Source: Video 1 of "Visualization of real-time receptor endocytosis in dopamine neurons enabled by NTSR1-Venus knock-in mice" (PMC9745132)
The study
The authors made knock-in mice in which the neurotensin receptor NTSR1, a G protein-coupled receptor, carries the yellow fluorescent protein Venus at its C-terminus and is expressed from its own gene locus. They test whether the tagged receptor works and map and follow it in neurons, brain slices and animals.

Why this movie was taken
It is part of the functional test of the tagged receptor in living cells. Primary hippocampal neurons from newborn homozygous Ntsr1 Venus/Venus pups, 7 days in culture, were treated with 1 μM PD149163, an NTSR1 agonist; a separate movie shows vehicle. Single panel, live confocal, 63x objective by the methods (60x in the caption), zoom 2, room temperature. Yellow is the Venus signal, i.e. the receptor itself; there is no other marker. The methods give 20 min of filming, one image every 30 s, drug added at 1 min; this file has only 12 frames, so the time per frame is unsure. No clock or scale bar is visible.

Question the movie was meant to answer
Does the distribution of NTSR1-Venus in living neurons change after the agonist is added, and if so, how, where and when?

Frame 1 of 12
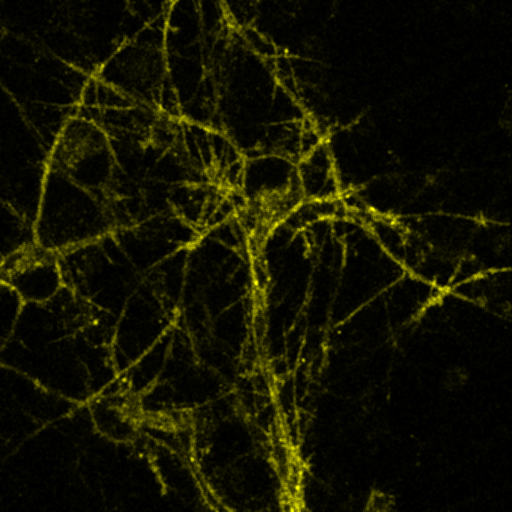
These hippocampal neurons, a week in culture, have built a dense mesh of neurites, and they carry NTSR1-Venus over most of their surface. NTSR1 is the receptor for the peptide neurotensin and couples mainly to Gq, which drives phospholipase C and calcium release. In other cells, agonist binding also leads to receptor phosphorylation, arrestin recruitment and clathrin-mediated endocytosis. Because Venus sits on the receptor's cytoplasmic tail and expression comes from the native locus, the signal follows receptor at near-natural levels. PD149163 will test whether the tagged receptor still responds and relocates.

The receptor now looks mostly resting and at the surface. In the central neuron, a thin, continuous line of receptor bounds the cell body beside the unlabelled nucleus, and thicker dendrites are brighter along their edges than in their cores, as expected of membrane protein. Fine side branches, probably filopodia, are labelled too. A grainy pool lies on one side of the nucleus, toward the base of the main dendrite; it is probably newly made receptor in the ER and Golgi, though endosomes could contribute. Bright puncta are present but sparse, so some receptor may already be clustered or in vesicles. This frame is presumably the pre-drug baseline, though no clock confirms it.

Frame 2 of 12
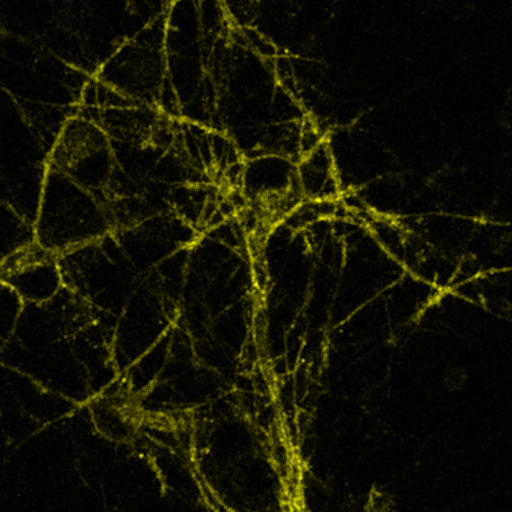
The receptor has not visibly redistributed: NTSR1-Venus still outlines the central cell body as a thin, continuous line, and dendrite edges and fine branches stay labelled. The perinuclear pool keeps its place and grain, with no clear gain in puncta. Either the agonist has not yet reached the cells, or it has bound too recently for endocytosis to show. In other cells, Gq signalling starts within seconds, whereas GPCR uptake takes minutes, so an unchanged surface does not rule out active signalling.

The neurons themselves are alive and motile. Some thin side processes have shifted or changed shape, including those beneath the arching dendrites, probably through ordinary actin-driven filopodial remodelling. A few bright spots along the main dendrite are dimmer or displaced while others appear nearby, which fits vesicle movement or slight focus drift; with no net increase, it is not evidence of internalization.

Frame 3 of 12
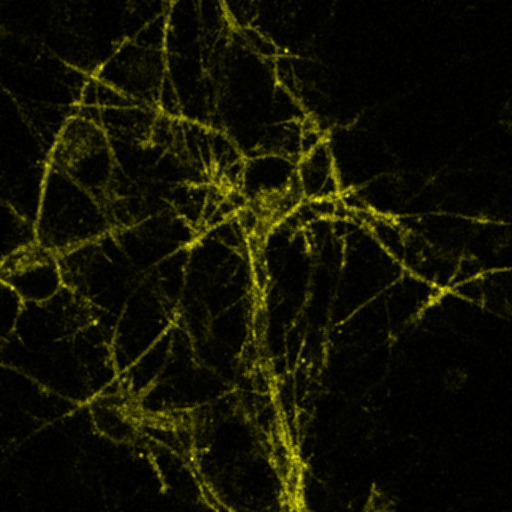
Most NTSR1 is still at the surface: the receptor line around the central cell body remains continuous, and the dendrites stay edge-labelled. Inside that cell, the perinuclear pool keeps its brightness and grain, but a brighter spot has appeared where it meets the side of the nucleus, and a few small spots stand out along the base of the main dendrite. These could be the first receptor-loaded endosomes, since agonist-driven uptake in other cells gathers diffuse surface receptor into vesicles. They could equally be existing vesicles or Golgi elements moving into the optical plane. The faint neurites above the cell body have dimmed while the neurite joining its left side has become sharper, so focus has probably shifted a little. I would call this a hint, to be trusted only if puncta keep accumulating while the surface line weakens.

Thin side processes around the cell body keep changing shape, consistent with the filopodial remodelling already seen before any clear receptor response.

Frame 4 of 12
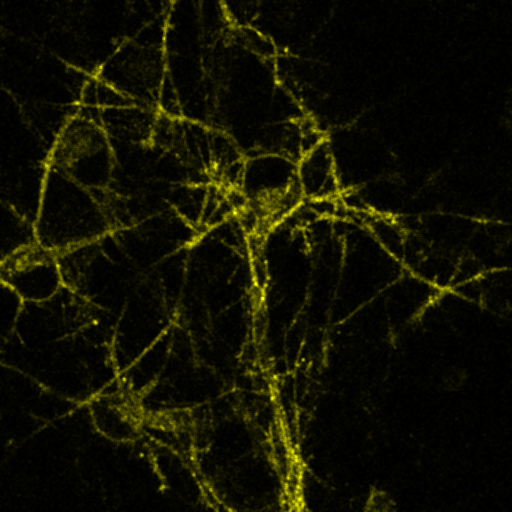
NTSR1 still sits mainly at the surface, and there is no convincing uptake yet. In the central neuron, the receptor line over the nucleus remains continuous, so there is no sign that the plasma membrane is losing receptor. The perinuclear pool keeps its brightness and grain, and the bright spot beside the nucleus has become a short, dimmer streak. That fits a Golgi element or a pre-existing vesicle better than an accumulating endosome, which weakens the previous note's tentative reading.

Across most neurites receptor has become slightly grainier, by about 7%, and a few spots have brightened, at the left base of the cell body and where labelled strands meet along the main dendrite. They could be receptor clustering or early endosomes, but overlapping membranes would look similar. Fine neurites have faded at the same time, and in the vehicle movie a passing focus dip raises graininess by as much, so this step alone is not a response. Receptor may already be signalling, which Venus position alone cannot report.

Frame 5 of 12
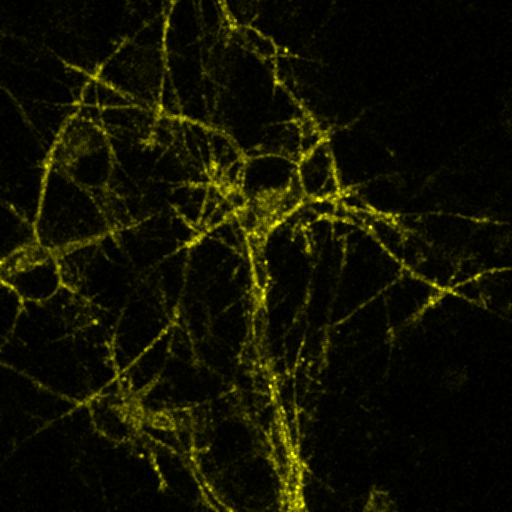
NTSR1 may be starting to gather into clusters along the dendrites, the most credible sign so far of a response to agonist. On the arching dendrites to the right of the central cell, receptor that had been spread fairly smoothly is now more beaded, with a distinct bright spot where there was only diffuse signal. Dots already present along one edge of the main dendrite are somewhat brighter. Grouping at the membrane, in clathrin-coated pits or early endosomes just beneath it, would give this pattern, but this resolution cannot tell pits from vesicles.

Bulk surface loss is not evident: the receptor line over the nucleus is still continuous, and the perinuclear pool has not clearly grown. If this is uptake, it is early and easiest to see in dendrites, where thin processes make small clusters stand out. A ring-like structure within a neighbouring cell has sharpened while nearby neurites faded, so focus drift could explain part of the graininess; the spots need to persist and multiply.

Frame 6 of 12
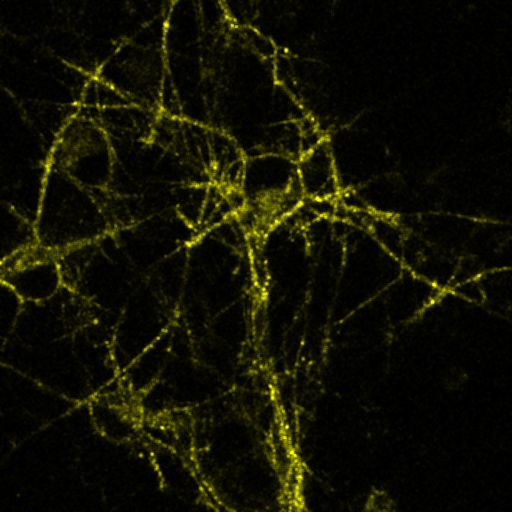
NTSR1 clustering now looks convincing, because beading has persisted and strengthened across nearly the whole field. Along the central neuron's main dendrite, receptor that partly formed smooth edge lines now resolves into rows of distinct dots, with more at the branching strands farther out and along a thin neurite under the arch. This fits agonist-bound receptor being gathered, probably by arrestin and clathrin, into pits and early endosomes. Dots in line with the dendrite edge could still be at the membrane.

Several small dots now also stand out within the base of the main dendrite, where it leaves the cell body, some inside the cell outline. They are the first candidates for receptor that has left the membrane, although receptor on the cell's upper or lower surface would look the same. The receptor line over the nucleus is as bright as before and only slightly less even, so the surface there is not visibly depleted, and the perinuclear pool has not grown.

The bright spot singled out earlier on the arching dendrite has faded, so single dots are weak evidence. The neighbouring cell's ring has given way to scattered spots, and slight focus drift could contribute there.

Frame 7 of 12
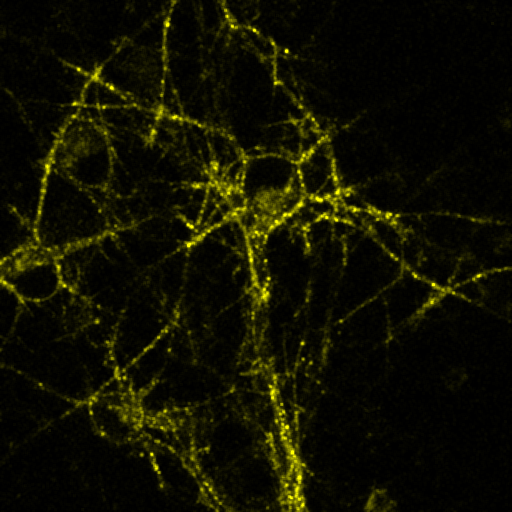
NTSR1 keeps condensing into puncta, and the change now involves the neighbouring neurons as well as the central one. Thin neurites beside the central cell body and on the branches arching away from it, where receptor was partly smooth last time, now read as strings of separate dots, and the sides of the cell body look beaded too. The outline and processes of the lower-left neuron, and the dendrite climbing from the cell at the left edge, are dotted in the same way. A response shared by all these cells fits an agonist that bathes the whole dish. Persistence across three frames and many processes makes random flicker unlikely. It fits continuing recruitment into coated pits and early endosomes, although the dots still follow the neurite outlines, so many may not yet have left the membrane.

The receptor line over the nucleus remains continuous and clear. Some faint side branches have dimmed, either because receptor is concentrating elsewhere or through focus drift or bleaching. The dots where the main dendrite leaves the cell body have persisted and sharpened, but the perinuclear pool has not clearly grown, giving no evidence of bulk transport to the cell body.

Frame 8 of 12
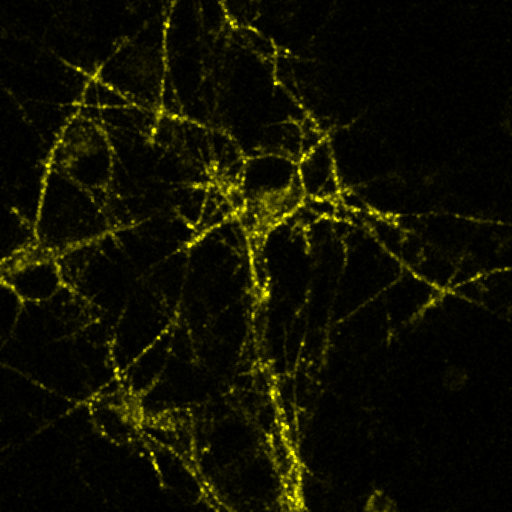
NTSR1 continues to gather into puncta, and the central cell body now shows it as well as the neurites. Receptor along the left side of the nucleus, previously a partly joined band, has broken into separate dots. Those already seen in the cytoplasm where the main dendrite begins hold their places, and one just below the left of the perinuclear pool has brightened. Their persistence inside the cell outline makes them better candidates for endosomes, although receptor on the cell's upper or lower surface could look the same in one optical plane. In the far part of the main dendrite, fine dots are giving way to fewer, larger clusters, perhaps as neighbouring pits or early endosomes group or fuse, which this resolution cannot separate.

The smooth signal between dots is thinning on several neurites, and some fine side processes are fainter, as expected if clusters draw on diffuse surface receptor; bleaching or drift could add to this. Uptake is still partial: the line over the nucleus persists, slightly more uneven, and the perinuclear pool has not clearly brightened. The change is gradual, which fits endocytosis proceeding at many sites rather than one sudden event.

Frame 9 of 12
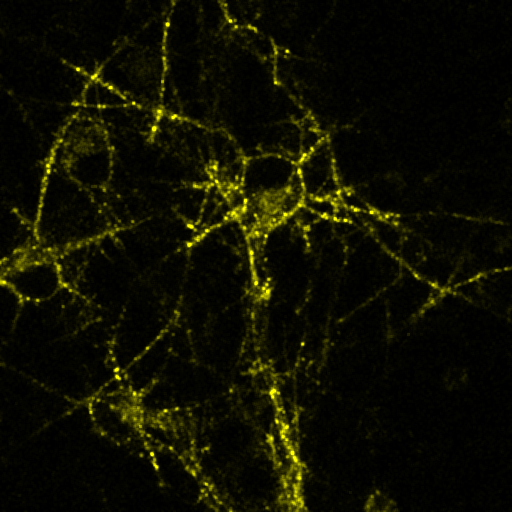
NTSR1 is still condensing into puncta, but the new gain lies in contrast more than in the spread to new processes. On the branches leaving the right side of the central cell body, a partly smooth, wavy strand has given way to a cleaner row of separate dots. The process hanging beneath them has also broken into beads. Several dots persist inside the base of the main dendrite, which strengthens the case for endosomes there.

Many bright clusters, such as the group farther along that dendrite, have stayed almost in place. That suggests pits or locally held early endosomes, not vesicles moving rapidly toward the cell body, though fast trips between frames would be missed. The perinuclear pool has not clearly brightened.

Cell-body outlines are joining in: bright dots have formed on the outline of the cell at the left edge beside its nucleus, and the line over the central nucleus, though still traceable and as bright overall, is becoming dotted. Faint side branches and the haze between dots have dimmed further, consistent with depletion of diffuse surface receptor, but bleaching or a small focus shift probably contributes. Substantial surface receptor remains.

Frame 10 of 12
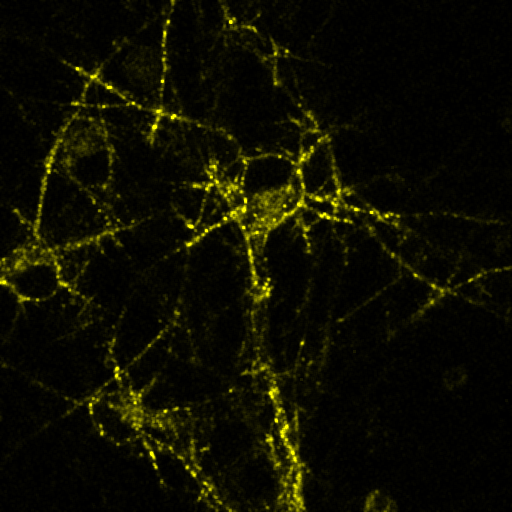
NTSR1 is still moving into discrete puncta, and the most informative gain is now inside the central cell body. Several sharp dots stand out within and just below the perinuclear pool, including one near its right edge, clear of the cell outline, where the previous frame showed mostly grain. These are probably endosomes carrying internalized receptor, although Golgi elements or receptor on the cell's upper or lower surface could look similar. The pool as a whole has not clearly brightened, so any delivery to the cell body is modest.

In the processes, the pattern is mostly holding: the neurite running from the left of the cell body is more cleanly beaded, while the cluster along the main dendrite stays put, as expected of local sorting. The line over the nucleus persists with a brighter spot, so uptake remains incomplete. The upper neurite and a neighbour's outline have faded, which probably reflects focus drift more than receptor loss.

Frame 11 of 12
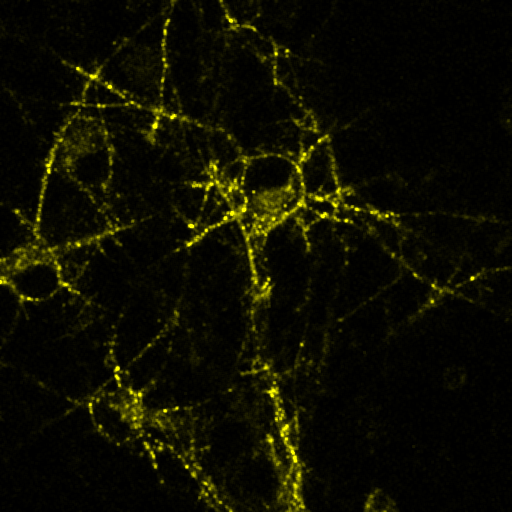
NTSR1 puncta persist and are becoming easier to separate from the biosynthetic pool in the central cell body. The receptor beside the nucleus now looks smoother, while distinct dots crowd the cytoplasm below it, toward the base of the main dendrite, and another has appeared just inside the left side of the cell. Small dots set apart from a smooth ER- or Golgi-like pool are what I would expect of endosomes holding internalized receptor, although a slight focus change could also smooth the pool. Several, including the one at the pool's right edge, sit where they did last time, so these look held in place and not in transit.

Elsewhere the redistribution is close to a plateau: the neurite left of the cell body keeps its beads, and the cluster along the main dendrite stays in place, though its dots have partly merged into short streaks. The line over the nucleus remains traceable, and last frame's brighter spot on it is dimmer but still there, so receptor is clustering on this stretch of surface too. Substantial receptor is still at the surface.

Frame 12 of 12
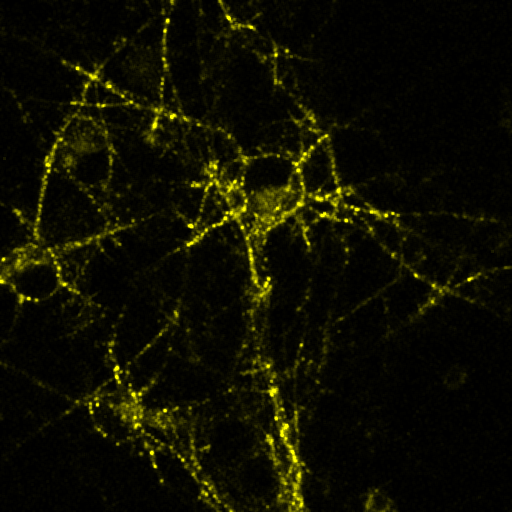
NTSR1 ends the movie largely in puncta, and this last interval holds the pattern without extending it. On the lower-left neuron, the already dotted outline and short process keep their beads, with the process slightly more broken up. In the far part of the main dendrite, the large clusters stay put, as expected of pits or endosomes held locally. Signal is a little stronger across the field, including in faint processes, so part of the earlier dimming was focus and not receptor loss.

In the central cell body, the cytoplasmic dots are less distinct than last time: the one at the pool's right edge has gone, while one below the pool and one at the left base remain. Some vesicles may have moved, fused or left the optical plane. The pool has not clearly grown. The line over the nucleus is dotted and weaker in places on its right side, but its overall brightness matches the start, so receptor there is regrouped more than lost.

Overall, diffuse receptor gradually became punctate, most clearly in neurites. This fits agonist-driven clustering and partial endocytosis. The vehicle movie shows no such beading, only some dimming, which supports PD149163 as the cause; proving uptake requires a surface or endosome marker.

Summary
NTSR1 is a Gq-coupled receptor. In other cells, agonist triggers signalling, then phosphorylation, arrestin binding and clathrin-mediated uptake; in engineered cells without β-arrestins, NTSR1 no longer reaches endosomes (PMC8433439). Here Venus follows receptor position, not signalling. Times are given as frames; if the 12 frames span the stated 20 min, each step is roughly 1.7 min, which is unconfirmed.

In frames 1–4, receptor spread along cell-body and neurite outlines, with a grainy perinuclear pool, probably ER and Golgi. Fine side processes kept changing shape. A slight graininess at frames 4–5 was no larger than focus can produce. From frame 6, receptor clearly gathered into beads along neurites, and candidate endosomes appeared at the base of the main dendrite. By frame 7 neighbouring neurons were beaded too. In frames 8–9 dots in the far main dendrite coarsened into fewer, larger clusters, the signal between dots thinned, and cell-body outlines became dotted. In frames 10–11 more dots stood out within the central cell body, several holding their places, while the pattern elsewhere approached a plateau. The central cell's perinuclear pool did not clearly grow, and its outline over the nucleus became dotted without losing overall brightness. Receptor therefore seems to be clustered and partly internalized locally. Overall dimming also includes bleaching or focus drift.

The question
Yes: NTSR1-Venus shifts from a largely continuous surface pattern to discrete puncta. The change is gradual, hinted at in frames 4–5, clear at frame 6, widespread by frame 7 and strongest in frames 10–12. Puncta hold about 13% of the signal at first and 24% at the end; in the vehicle movie the share stays near 17%, and graininess changes by about 4% instead of 61%. It is clearest in neurites; cell-body surfaces follow around frames 8–9. Comparing frames 1 or 3 with 9 and 12 shows it best.

The vehicle comparison supports PD149163 as the cause, though each condition is a single field and the addition time is unmarked. Destination stays open: without an endosome or surface marker, coated pits and endosomes look alike. Partial endocytosis is the likeliest reading. In knock-in hippocampal neurons, tagged opioid receptors likewise move from the membrane into vesicles by 15 min of agonist (PMC7583997).

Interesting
1. Many clusters stay nearly in place, notably along the central neuron's main dendrite, as do several dots in its cell body. This could mean fixed endocytic sites or locally retained endosomes, favouring local recycling or signalling; NTSR1 recycles from early endosomes in colonocytes but goes to lysosomes in other cell types (PMC4763298). Confidence is moderate, because fast trips between frames would be missed. Faster imaging with clathrin, Rab5 and Rab11 markers, plus agonist washout, would test it.

2. Faint structures, including fine side processes that are probably filopodia, lose about 30% of their signal by frame 12, against about 12% with vehicle. Receptor may drain into neighbouring clusters, or the processes may retract. Confidence is low, since dimming begins before clear clustering and partly recovers at the end, so focus contributes. A membrane marker, replicate fields and z-stacks would separate these.

3. Beading varies: the neurites crossing at the central cell's far right become strongly dotted, but a fine straight process joining them stays nearly smooth while losing more than half its signal. This could reflect axon–dendrite or cell-type differences, too little receptor to form clusters, or focus. Confidence is low. A cytosolic fill, which would also exclude neurite swelling, MAP2 and ankyrin-G staining and an arrestin or dynamin block would help.

